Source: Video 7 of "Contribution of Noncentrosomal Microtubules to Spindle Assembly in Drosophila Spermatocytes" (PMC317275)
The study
The authors film living Drosophila primary spermatocytes going through meiosis I by time-lapse confocal microscopy. They compare control cells with two conditions used to keep the centrosomes away from the nuclear region, mutation in the gene abnormal spindle (asp) and transient treatment with the microtubule drug colcemid, and examine the spindle, the chromosomes and cell division.

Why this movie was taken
It is the second of two movies of chromosomes in asp mutant spermatocytes (asp E3/asp L1); other movies show control and colcemid-treated cells. The paper describes flies carrying a His2AvD-YFP histone fusion (chromosomes) together with GFP-alpha-tubulin (microtubules) for this part of the work. The frames are a single greyscale panel with bright compact signal, probably the chromosome marker; whether the tubulin signal is also included is unsure. Several cells may be in view. No clock or scale bar is printed. Most recordings in the paper were taken every 15-30 s, but the interval for this movie is not stated.

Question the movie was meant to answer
How do the chromosomes behave during meiosis I in asp mutant spermatocytes, and where do they end up?

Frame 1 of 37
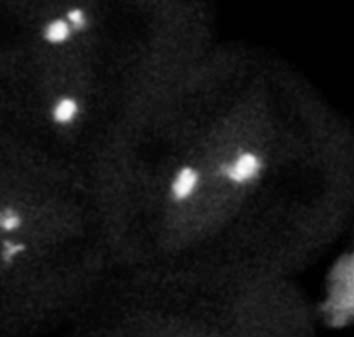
These are primary spermatocytes in meiosis I, and the compact bright signal is most likely His2AvD-YFP on condensed chromosomes. A Drosophila male has four bivalents: three large (X-Y, 2 and 3) and a tiny fourth pair. Normally, two centrosomes migrate to opposite sides of the nucleus, and their asters supply the microtubules and poles of a spindle that bi-orients each bivalent, then pulls homologues apart. In asp mutants, the authors use the centrosomes' failure to take up these positions to ask whether chromosomes and the nuclear region can organise a working spindle themselves, and whether homologues still segregate.

The central cell has fully condensed its chromosomes but has not gathered them on a single plate: two large masses lie well apart, one with a fainter projection that may be a fourth chromosome or part of another bivalent. They sit in a faintly brighter, elongated zone, perhaps the nuclear/spindle region with unbound histone or some tubulin. This fits prometaphase with separate bivalents, although one still image cannot exclude homologues already separating, and a third large bivalent may be out of focus. Neighbouring cells also carry separate condensed masses, whereas the large, dimmer nucleus at the edge looks uncondensed and probably belongs to another cell type or stage.

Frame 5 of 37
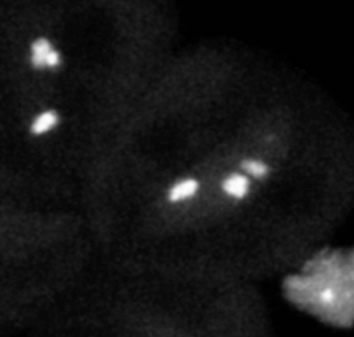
The central spermatocyte is still moving and turning its bivalents without separating homologues. Its double mass has resolved into a bright body and a dimmer one beside it, so the cell now shows three sizeable bodies, as expected for the X-Y, second and third bivalents. This supports the prometaphase reading: the projection seen earlier was probably part of the third large bivalent, now coming out from behind its neighbour. The gap between the two original masses narrowed and then widened slightly, unlike the steady separation of anaphase.

The solitary bivalent has also swung so that its long axis lies along the elongated nuclear zone. Whole-field drift cannot explain such relative motion; microtubules probably pull on the kinetochores, though tumbling or focus changes may contribute. A faint speck farther along the zone could be the fourth bivalent.

In the neighbouring cell, the small body shifts around its larger partner but the third stays apart, so no plate has formed there either. The edge nucleus, carried further into view by drift, keeps diffuse chromatin with a compact focus, supporting an uncondensed state.

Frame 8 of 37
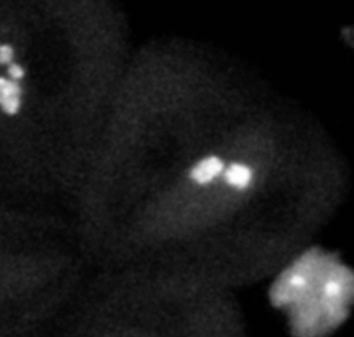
The central spermatocyte is starting to congress its bivalents. The solitary bivalent held its place at first, then moved quickly toward its bright neighbour and stopped almost beside it. The pair now lies near the middle of the elongated nuclear zone, obliquely across it. The solitary bivalent's long axis still runs along that zone, as expected if microtubules pull its homologues toward opposite ends. The bivalents are thus probably being bi-oriented without normally placed centrosomes, although the spindle itself cannot be clearly seen.

The third bivalent did not follow simply: it moved away from its neighbour, came partly back, then vanished. Its earlier dimness suggests it left the focal plane, though it could be hidden behind its neighbour, so a complete plate is not shown.

In the neighbouring spermatocyte, the separate bivalent steadily closes on the cluster until they touch, while the cluster loosens into smaller bodies. This suggests similar gathering there, perhaps because cells of one cyst enter meiosis together.

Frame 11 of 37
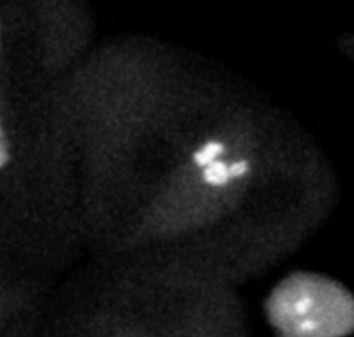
The central spermatocyte is gathering all three large bivalents into one loose group, probably late congression rather than anaphase. The two visible bivalents first close up until they touch. A dimmer lobe then emerges beside the second and becomes a distinct third body, still apparently linked by a narrow bridge. This is most likely the bivalent lost earlier, which was hidden or out of focus; a homologue pulling away is less likely, because the neighbour it emerges from stays large and round.

The outer two bivalents point their long axes along the elongated zone, and together the three span its width. This fits kinetochores pulled toward opposite ends, so the asp cell seems able to bi-orient bivalents, although the spindle itself is not resolved. The middle bivalent sits slightly toward the longer side of the zone, so the plate is uneven. The group also now looks off-centre rather than near the middle, as I said earlier.

The neighbouring spermatocyte drifts almost out of view, so its progress can no longer be judged.

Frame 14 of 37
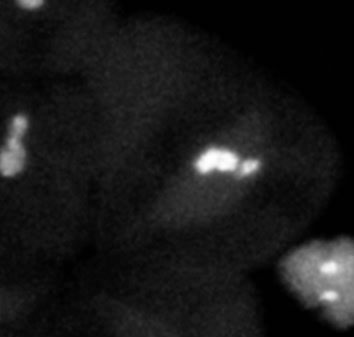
The central spermatocyte is packing its bivalents into a tighter, plate-like group, still without visible anaphase. The two larger bivalents first press into one compact mass, with the third beside it across the elongated zone. The mass then opens into a curve and swings round, so that all three now form a short row spanning the zone obliquely. The third bivalent briefly gaps from its neighbours, then nearly rejoins them, its long axis again roughly along the zone. Such small back-and-forth movements suggest kinetochores under opposing microtubule pulls, although rotation in depth could also produce them. The faint zone extends on both sides of the row, longer on one side, consistent with a lopsided bipolar spindle; its poles cannot be resolved.

The neighbouring spermatocyte, drifting back into view, has its chromosomes in a lumpy chain, probably touching bivalents, with no clear homologue separation. The edge nucleus keeps diffuse chromatin with two compact foci, so it is not entering division.

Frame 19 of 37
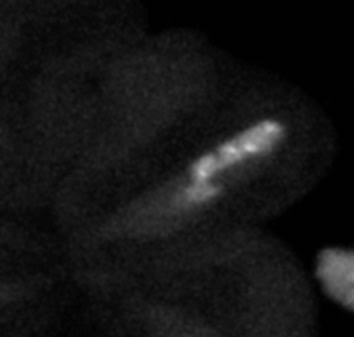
The central spermatocyte has probably begun anaphase I, but its homologues are not parting cleanly. The row first folds back into one compact mass, which then divides into two bodies lying along the elongated zone. Within a few frames these lengthen into a lumpy, dimmer bar that stretches farther along the zone, fastest at first and slowing by the end. This directional stretching differs from the earlier back-and-forth jostling, so opposing kinetochore pulls are probably now drawing chromatin toward both ends.

No gap opens in the bar, so trailing arms or unresolved homologue links may still bridge it; bivalents rearranging end to end remains an alternative. The third bivalent slips to one side, dims and joins the bar's inner end without visibly splitting, perhaps lagging or partly out of focus.

The faint zone also lengthens on its longer side while chromatin reaches its shorter end, consistent with a lopsided spindle elongating. The neighbouring spermatocyte leaves the view.

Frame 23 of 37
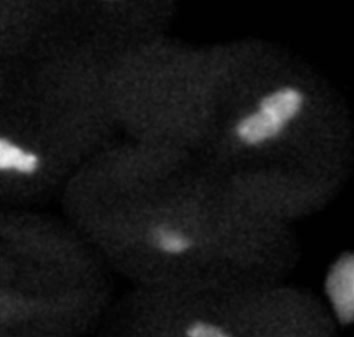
The central spermatocyte is now clearly in anaphase I, and the division looks unequal. The small, dim body at the inner end of the bar breaks contact and travels down the longer side of the faint zone, the distance between group centres growing by half over the last three frames. This steady one-way separation is unlike the earlier jostling, so spindle forces are probably pulling the groups apart; cytoplasmic flow from a contracting furrow is another possibility, proposed for spermatocytes without working kinetochores (PMC5957430). The bar stays whole and shortens into a compact two-lobed mass near the other end.

I earlier read the bar as homologues being drawn both ways; it now behaves as one group. The departing body can be followed back to the third bivalent of the plate and carries a similar share of the chromatin signal, a little under a fifth. One bivalent may therefore have left without splitting while the other two stayed together, though one focal plane cannot prove it.

The faint zone bends as it thins between the groups, then fades, perhaps as spindle material reorganises. A darker band now crosses the cell between the groups and one flank is notched. This may be an early furrow, but membranes or mitochondria around the spindle could also make the band.

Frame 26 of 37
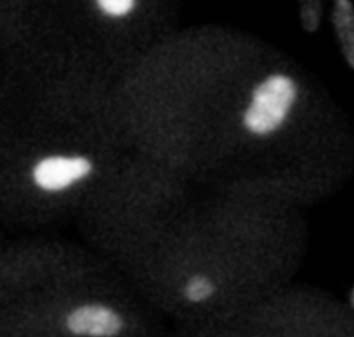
The central spermatocyte is moving from late anaphase I toward telophase with its chromatin split very unequally. The two groups are still separating, about a quarter farther apart than before, so spindle elongation or poleward pull probably continues, although cell movement may contribute. The large group shortens, broadens and softens the groove between its two lobes, as expected when chromosomes gathered at one pole pack together before being enclosed in a nucleus.

The small group also rounds up into a compact body with a faintly dimmer centre, though neither decondensation nor a nuclear envelope is demonstrated. Its total signal falls by about a fifth as it moves, so part of it has probably left the focal plane. Its area, now roughly a quarter of its partner's, therefore understates its chromatin. The inequality still stands, because the group was already much smaller when it left the bar, and it fits one bivalent's worth of chromatin facing two.

The cell has become two-lobed, with one group in each lobe and a clear notch on one flank between them. This is the expected place for a cleavage furrow, but the notch does not clearly deepen here, so cytokinesis is not shown.

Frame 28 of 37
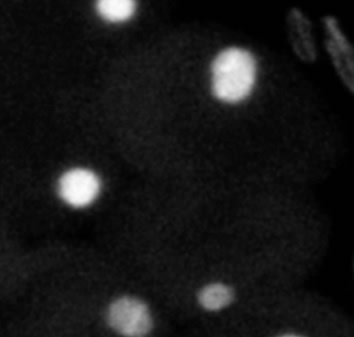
The central spermatocyte appears to be in telophase, with two unequal chromatin groups reorganising into nuclei. The large group shortens, widens and rounds into a smoother oval of slightly greater area, while swinging so that its long axis points more directly toward the small group. Homologues probably pack together and may be starting to decondense, though a nuclear envelope is not shown. The groups also move apart by about another tenth, mostly in the second step, through late spindle elongation or cell movement.

The small group becomes brighter and somewhat larger, keeping its dimmer centre. Part of its earlier dimness was therefore probably focal depth, but it is still well under half its partner's area, so unequal segregation remains the better reading. The cortical indentation between them does not deepen, so cytokinesis is still not shown.

In an adjacent cell, very bright condensed chromatin draws in its projection and becomes round, by compaction or by turning in depth.

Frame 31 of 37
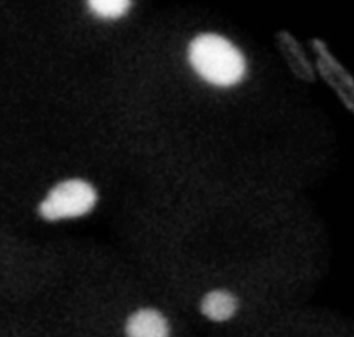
The central spermatocyte continues through telophase, its two unequal chromatin groups rounding up at opposite ends. They move apart by about another tenth, through residual spindle elongation or shifting of the cell. The large group smooths and grows slightly while swinging its long axis obliquely, away from the line toward its partner, so it may no longer be firmly held along the spindle axis. Nuclear swelling could explain the growth, but the group also brightens, so a change of focal depth may contribute.

The small group turns from an oval into a rounder body and loses its dimmer centre, which was therefore poor evidence for an early nucleus. It still has only about two-fifths of its partner's area, supporting unequal segregation. Completed cytokinesis is still not shown.

In the adjacent cell, the round chromatin lengthens and a small lobe reappears. This favours turning in depth over my earlier compaction reading, though a chromosome shifting within the group is possible.

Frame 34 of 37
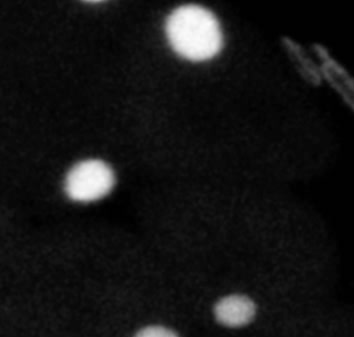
The central spermatocyte is in late telophase and is probably furrowing between its two unequal chromatin groups. The cell is pinched on both flanks: the notch on its free side deepens by about half, and a gap cuts in from the opposite side, beside the adjacent cell. The waist between them narrows by about a fifth, and by the last frame a thin, darker seam runs partly across it. This looks like a cleavage furrow moving inward, although the neighbour pulling away or a change of focal depth may contribute. A broad neck remains, so completed cytokinesis is still not shown.

The large group swings until its long axis lies across the line to its partner, then rounds up, which weakens the case for a firm hold along the spindle axis; turning in depth could contribute. Both groups grow slightly, perhaps as new nuclei swell and chromatin loosens, but the small one stays at about two-fifths of its partner's area, so missegregation remains the better reading.

The groups hold their spacing at first, then part by about a seventh. The large group's late shift partly matches that of the adjacent cell's chromatin, so cell movement, perhaps including the pinching, may explain much of it. The adjacent cell's chromatin loses its lobe again and rounds up, so turning in depth or merging remains possible.

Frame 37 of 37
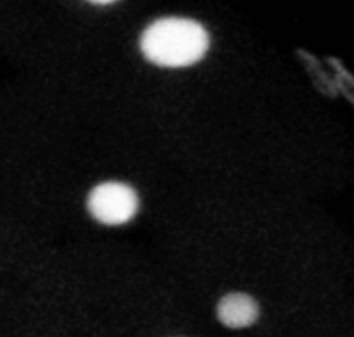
The central spermatocyte ends the movie in late telophase, its two unequal chromatin groups lying far apart as smooth, nucleus-like bodies. Their spacing widens slightly, then falls back to about its starting value, so active separation has probably finished; this supports cell movement over spindle elongation for the last shift. The large group quickly changes from round to oval, mostly between two successive frames, with its long axis across the line to its partner. Turning in depth or nuclear reshaping could cause this.

The small group rounds up and enlarges modestly, perhaps by nuclear swelling, but remains dimmer, with about two-fifths of its partner's area. It holds about a fifth of the chromatin signal, the same share the third bivalent had in the plate. This cell could thus separate chromatin into two groups, but probably as one whole bivalent against two. Other work reports frequent nondisjunction in asp males (PMC10047693). One focal plane cannot count chromosomes, so missegregation stays likely rather than proven.

The cell stays two-lobed, with a group in each lobe, but the notch does not clearly deepen further and the neck still looks broad. Cytokinesis often fails in asp spermatocytes (PMC10047693), so the outcome here stays open.

The adjacent cell's chromatin briefly shows its lobe again before rounding, further favouring turning over progressive compaction.

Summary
The interval is unstated, so times are frame numbers. Chromosomes are followed most likely by His2AvD-YFP. In meiosis I, microtubules normally bi-orient each bivalent between two poles, then separate homologues. The central asp cell begins with scattered, condensed bivalents (frames 1-5), moves them individually, and gathers three large ones into a loose, off-centre group (frames 8-14). Their long axes often lie along a faint elongated zone, probably the spindle region, which suggests bi-orientation. At frames 15-19 this zone lengthens by nearly half and most chromatin stretches along it as one bar, without a clean gap. The third bivalent slips aside, and by frame 23 it has become the small group leaving the bar, which recoils into one large mass. The groups move apart through frame 31, then round up and enlarge by frame 37, consistent with re-forming nuclei. The small one ends with about two-fifths of its partner's area and about a fifth of the total signal. The cell becomes two-lobed, and its waist narrows to about frame 34, probably by furrowing. Spindle poles, centrosomes, nuclear envelopes and completed cytokinesis were not resolved.

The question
The movie answers this partly. In this asp cell, condensed bivalents move, gather into an uneven plate-like group (frames 11-14) and then form two separated groups (frames 19-28), which end in different lobes of the cell (frame 37). Movement toward opposite ends therefore still occurs, but the split is clearly unequal. The small group's share of the signal matches that of the third bivalent in the plate, so probably one bivalent went one way whole and two went the other. In the paper's control movie the chromatin splits into two similar groups; in its other asp movie the chromatin stays together at one end while a furrow forms and relaxes. Outcomes thus differ between asp cells, and other work reports frequent nondisjunction in asp males (PMC10047693). The inference has limits: one plane cannot count chromosomes, the brightest chromatin was partly saturated in the plate, the tiny fourth pair was never followed reliably, and the small group was partly out of focus around frames 24-26. Centrosomes are not visible, so the cause is not shown.

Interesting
1. Unequal segregation follows apparent bi-orientation, and the third bivalent seems to leave unsplit along the zone's longer side (frames 15-23). A lopsided spindle or faulty attachments could cause this. In spermatocytes whose kinetochores are inactivated, unseparated homologues also move together to one pole, perhaps carried by furrow-driven flow (PMC5957430). I am fairly sure of the inequality and unsure of the cause. Volume imaging with chromosome-specific and kinetochore labels would count homologues and show which end leads.

2. Chromatin stretches as a continuous bar, then shortens into one mass instead of parting (frames 16-23). Two bivalents may have been pulled both ways without releasing their homologue links, but end-to-end rearrangement or overlap is also possible. Confidence is low. Labelling the proteins that join homologues in males, and laser cutting of the bar, would test it.

3. The chromatin groups brighten and enlarge as the surrounding cytoplasm darkens (frames 28-37: about two-fifths more area for the large group and three-fifths for the small). Re-forming nuclei may import free histone. Confidence is low because focus and display scaling could contribute. Calibrated volume imaging with a nuclear-envelope or import reporter, plus photobleaching of the cytoplasmic histone, would test it.

